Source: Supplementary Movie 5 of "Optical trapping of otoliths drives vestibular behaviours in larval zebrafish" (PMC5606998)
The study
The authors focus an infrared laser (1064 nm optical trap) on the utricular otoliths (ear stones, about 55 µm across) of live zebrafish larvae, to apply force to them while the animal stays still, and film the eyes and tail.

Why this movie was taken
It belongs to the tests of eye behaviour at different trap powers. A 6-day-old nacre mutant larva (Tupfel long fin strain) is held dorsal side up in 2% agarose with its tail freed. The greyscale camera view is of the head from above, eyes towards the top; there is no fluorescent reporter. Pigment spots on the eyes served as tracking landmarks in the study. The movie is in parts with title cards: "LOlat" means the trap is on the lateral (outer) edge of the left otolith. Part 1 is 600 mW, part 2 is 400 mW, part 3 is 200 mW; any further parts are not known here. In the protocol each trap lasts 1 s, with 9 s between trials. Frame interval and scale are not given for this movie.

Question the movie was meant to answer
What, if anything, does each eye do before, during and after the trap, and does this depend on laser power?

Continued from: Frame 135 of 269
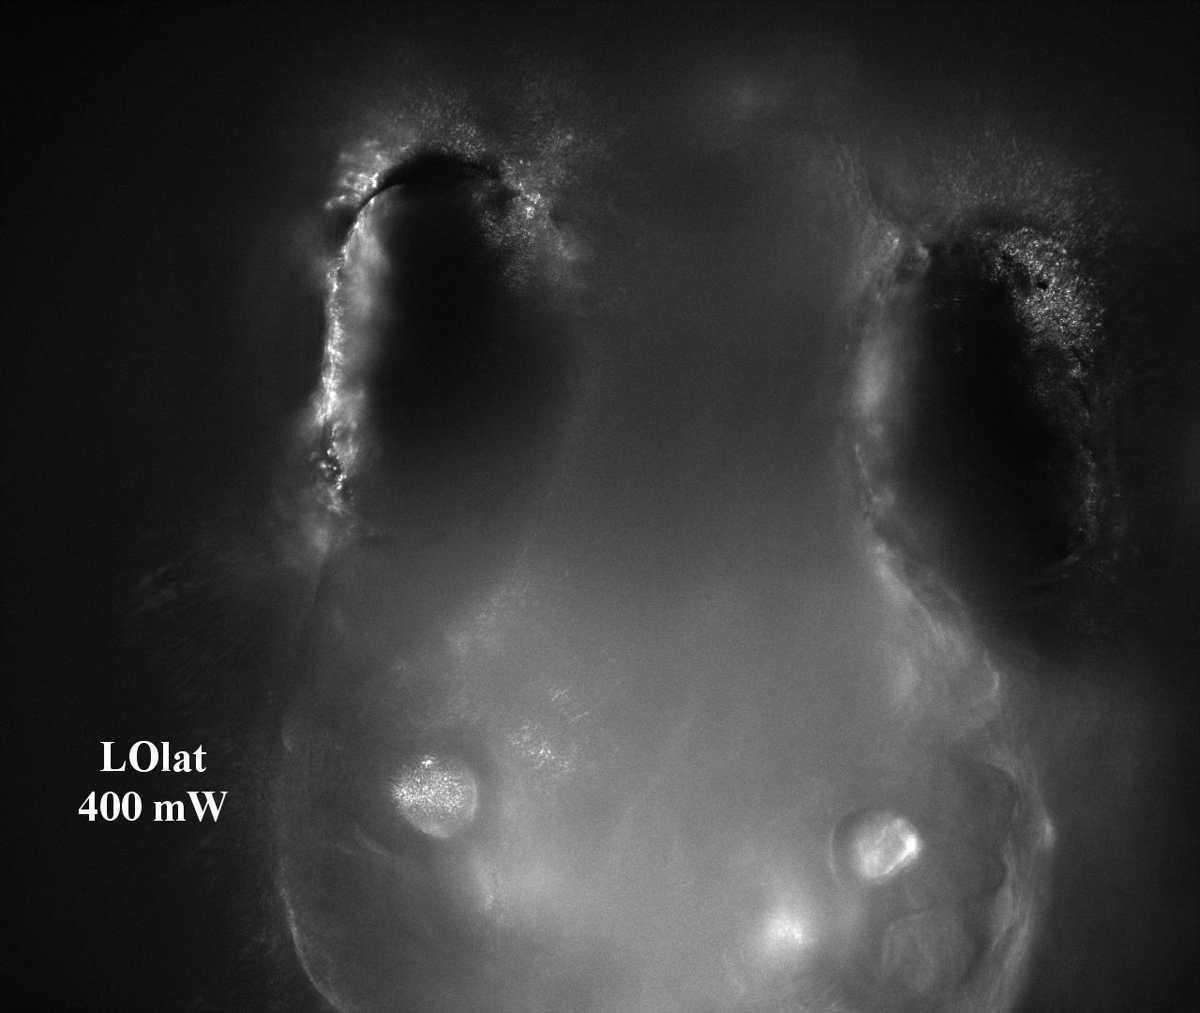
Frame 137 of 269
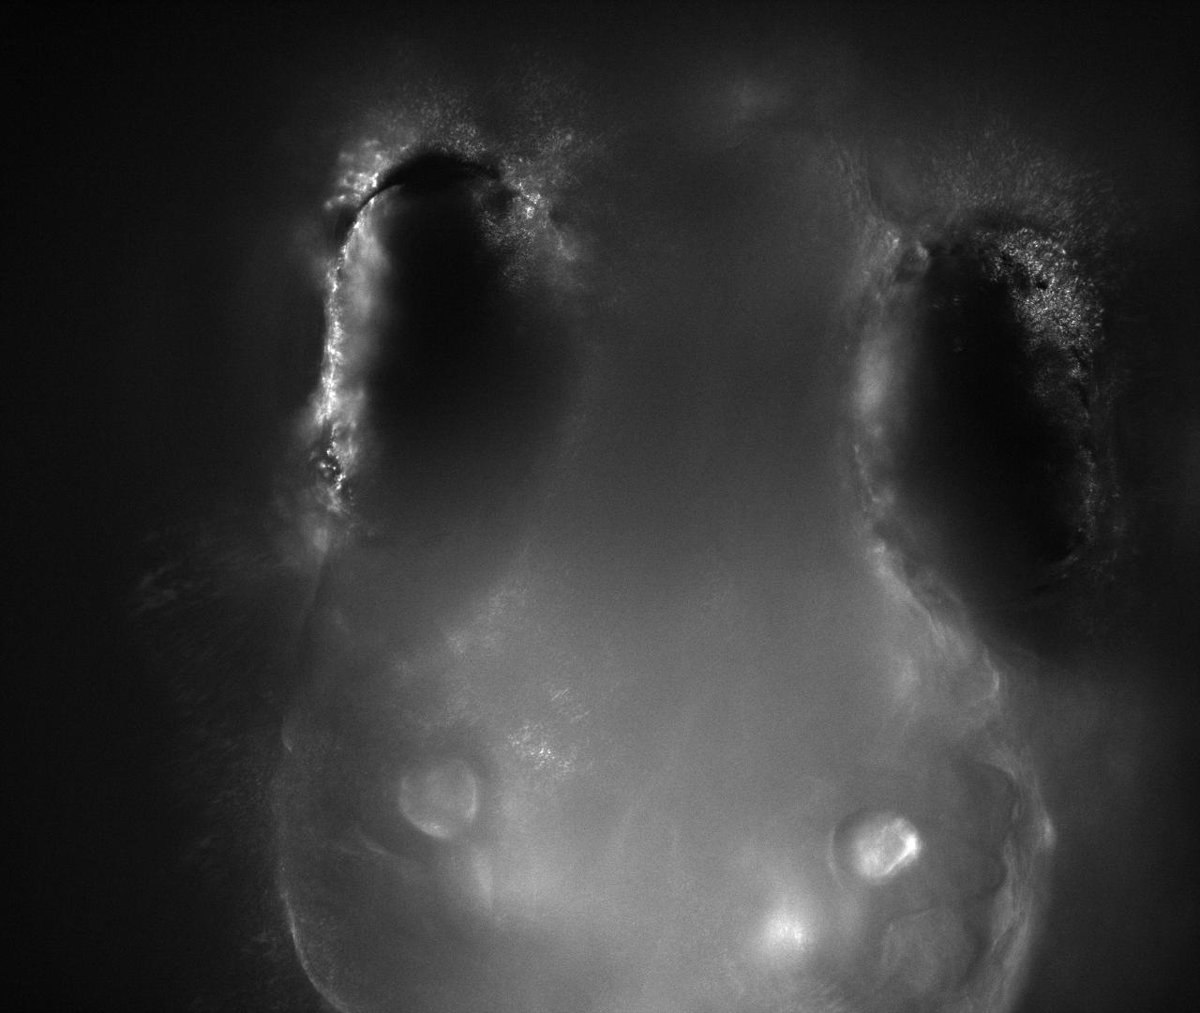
The 400 mW pull on the left utricle has ended, while both eyes still hold their counter-rolled posture. The left otolith sparkles strongly for one frame after the label goes, then loses all its sparkle in the next, so the sparkle marks the end of the force better than the label does. The left eye's inner iridophore speckle and the right eye's patch show no clear step back, and the right otolith and skin stay still.

The utricular bundles have probably begun to recoil, but the fall in vestibular drive has barely begun to show at the eyes. The eyes lag the light, which fits synaptic delay plus slow relaxation of muscle and orbit; brief residual heat would also fit. Here the end of the trap runs without a jump in eye position, so this release is a cleaner one to follow than the first. The otolith's outline does not visibly jump on release, so any displacement was probably too small to resolve here. Whether the eyes return as slowly and incompletely as in part 1 is still untested.

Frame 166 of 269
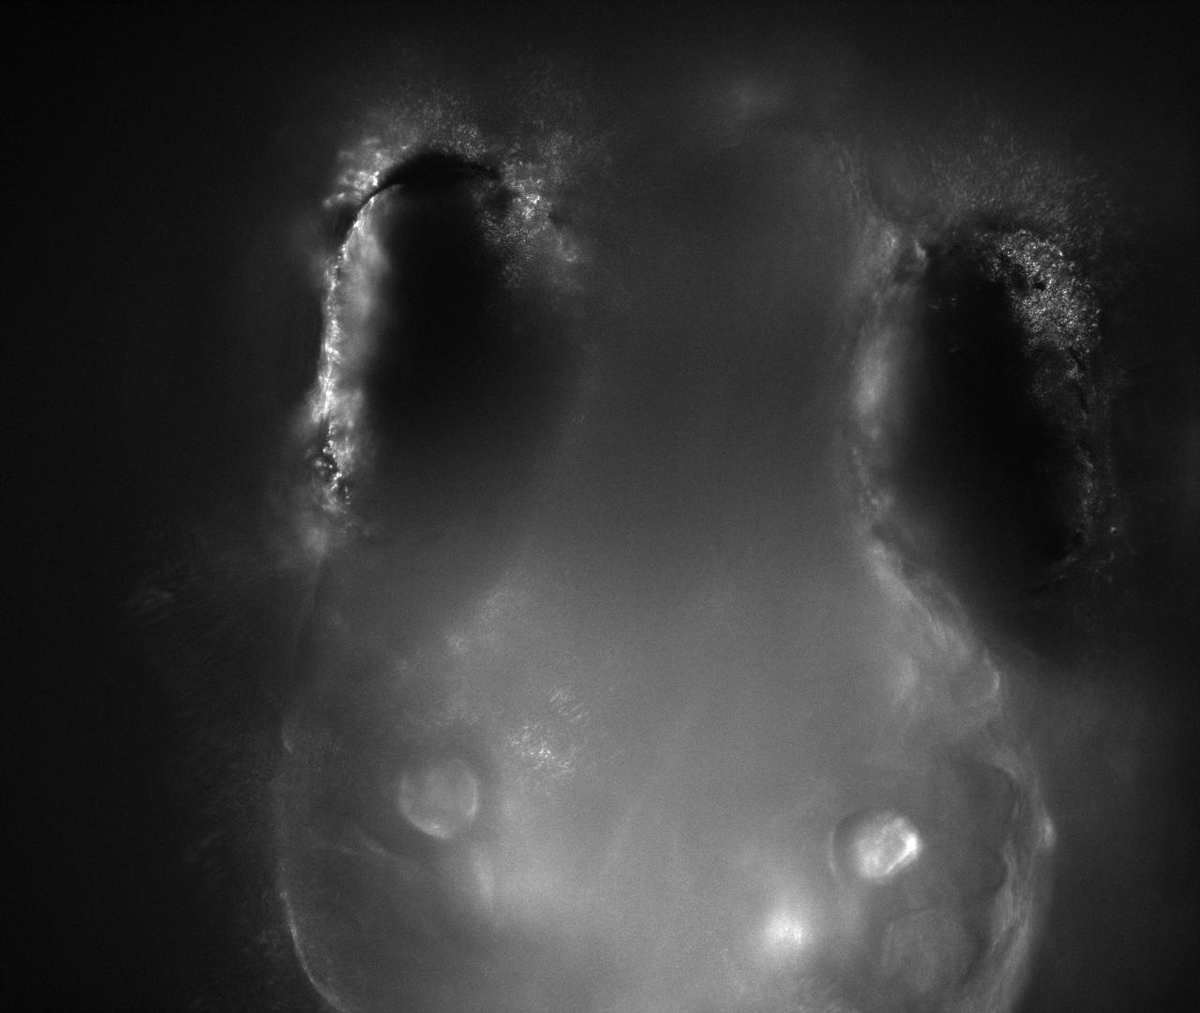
With the 400 mW pull over, the right eye rotates back toward its part 2 posture, so at this power too the counter-roll appears to depend on continued drive from the left utricle. Its speckle patch eases inward gradually, a little faster at first, and has recovered only about two fifths of its roll by the last frame, while both otoliths and the skin stay put. The return is again much slower than the onset.

The left eye's return cannot be read as a simple unrolling. The rear of its outer iridophore edge moves outward past its baseline while its front edge and inner speckle remain inward, so the eye keeps turning nasally, by about another half degree or more. That turn outlasts the pull, so it may be spontaneous gaze drift or a separate slow response.

Vestibular firing from the two ears has probably rebalanced long before the end of this interval, with a leaky gaze-holding integrator or viscoelastic orbital tissue delaying the eyes. The partial return makes lasting damage less likely, but it does not tell fading vestibular drive from slowly clearing heat. Relative to each eye's own baseline, the 400 mW roll was smaller than at 600 mW, clearly in the left eye and slightly in the right.

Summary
The utricle senses gravity when its otolith shears hair-cell bundles; hindbrain vestibular neurons then drive eye muscles to stabilise gaze. Here an optical trap replaced tilt. The sparkle lasts twenty frames at 400 and 200 mW; if that is the 1 s trap, a frame is about 50 ms. About ten frames of the 600 mW trap appear to have been cut, between frames 42 and 43.

At 600 mW, both eyes were steady (frames 11–31) until the left otolith sparkled from frame 33. Both then counter-rolled within a few frames, the left eye's top inward and the right eye's outward. After the light went off they crept back, and by frame 73 the right eye had recovered only about half its roll.

After the cut, the right eye rested several degrees more nasally. At 400 mW (sparkle 116–136) both eyes rolled in the same directions, and the right eye recovered about two fifths by frame 166. At 200 mW (sparkle 209–228) a smaller roll in the same directions peaked near frame 215, declined during the trap and kept fading to frame 254. The head stayed nearly still, so the eyes themselves rotated, probably through unbalanced utricular drive.

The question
Before trapping, both eyes are nearly steady at 600 and 400 mW; before the 200 mW trap the right eye is still drifting inward. The title cards are frozen images and do not count as baseline. During trapping, both eyes counter-roll as expected for left-ear-down tilt. Afterward, they return slowly and incompletely.

The response falls with power. The right eye's dorsal landmarks move outward by about 6.4, 5.8 and 2.6 µm at 600, 400 and 200 mW, and the left eye's outer edge moves inward by about 4.3, 1.8 and 0.5 µm. The 600 mW values come from before the missing frames, and the scale is from the 55 µm otolith. These are surface shifts, not angles, with one trial per power and a changed right-eye posture, so the ranking is firmer than the ratios.

Power alone cannot separate force from heat, since both scale with it. In Supplementary Movie 6, with the trap at the otolith's centre at 600 mW, eye landmarks move less than about 1 µm and no roll appears. That makes general heating an unlikely cause.

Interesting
First, pulling one otolith moved both eyes in coordinated directions. In larval zebrafish, one utricle reaches the superior muscles of its own side and the inferior muscles of the other through midline-crossing neurons (PMC5700419), so one ear may suffice. I am confident of the movement, less so of the pathway here; ablating crossing axons would test it. Pulling the left otolith medially at equal power should reverse the roll if force drives it.

Second, the eyes rolled within about 0.2–0.3 s, but much of the roll remained 1.5 s after release at 600 and 400 mW. A leaky gaze-holding integrator, slow orbital mechanics or lingering afferent drive could cause this asymmetry. I am confident of the asymmetry; recording motor neurons after release would separate neural from mechanical lag.

Third, horizontal gaze changed as well as roll. The left eye turned slowly nasally by about 1–2° in each part, during and after the trap, and the right eye shifted by several degrees between parts 1 and 2. Slight left-eye drift was already present before the pulls, so spontaneous drift is likely, perhaps hastened by the trap. I have low confidence in the cause; continuous filming with sham trials would test it.

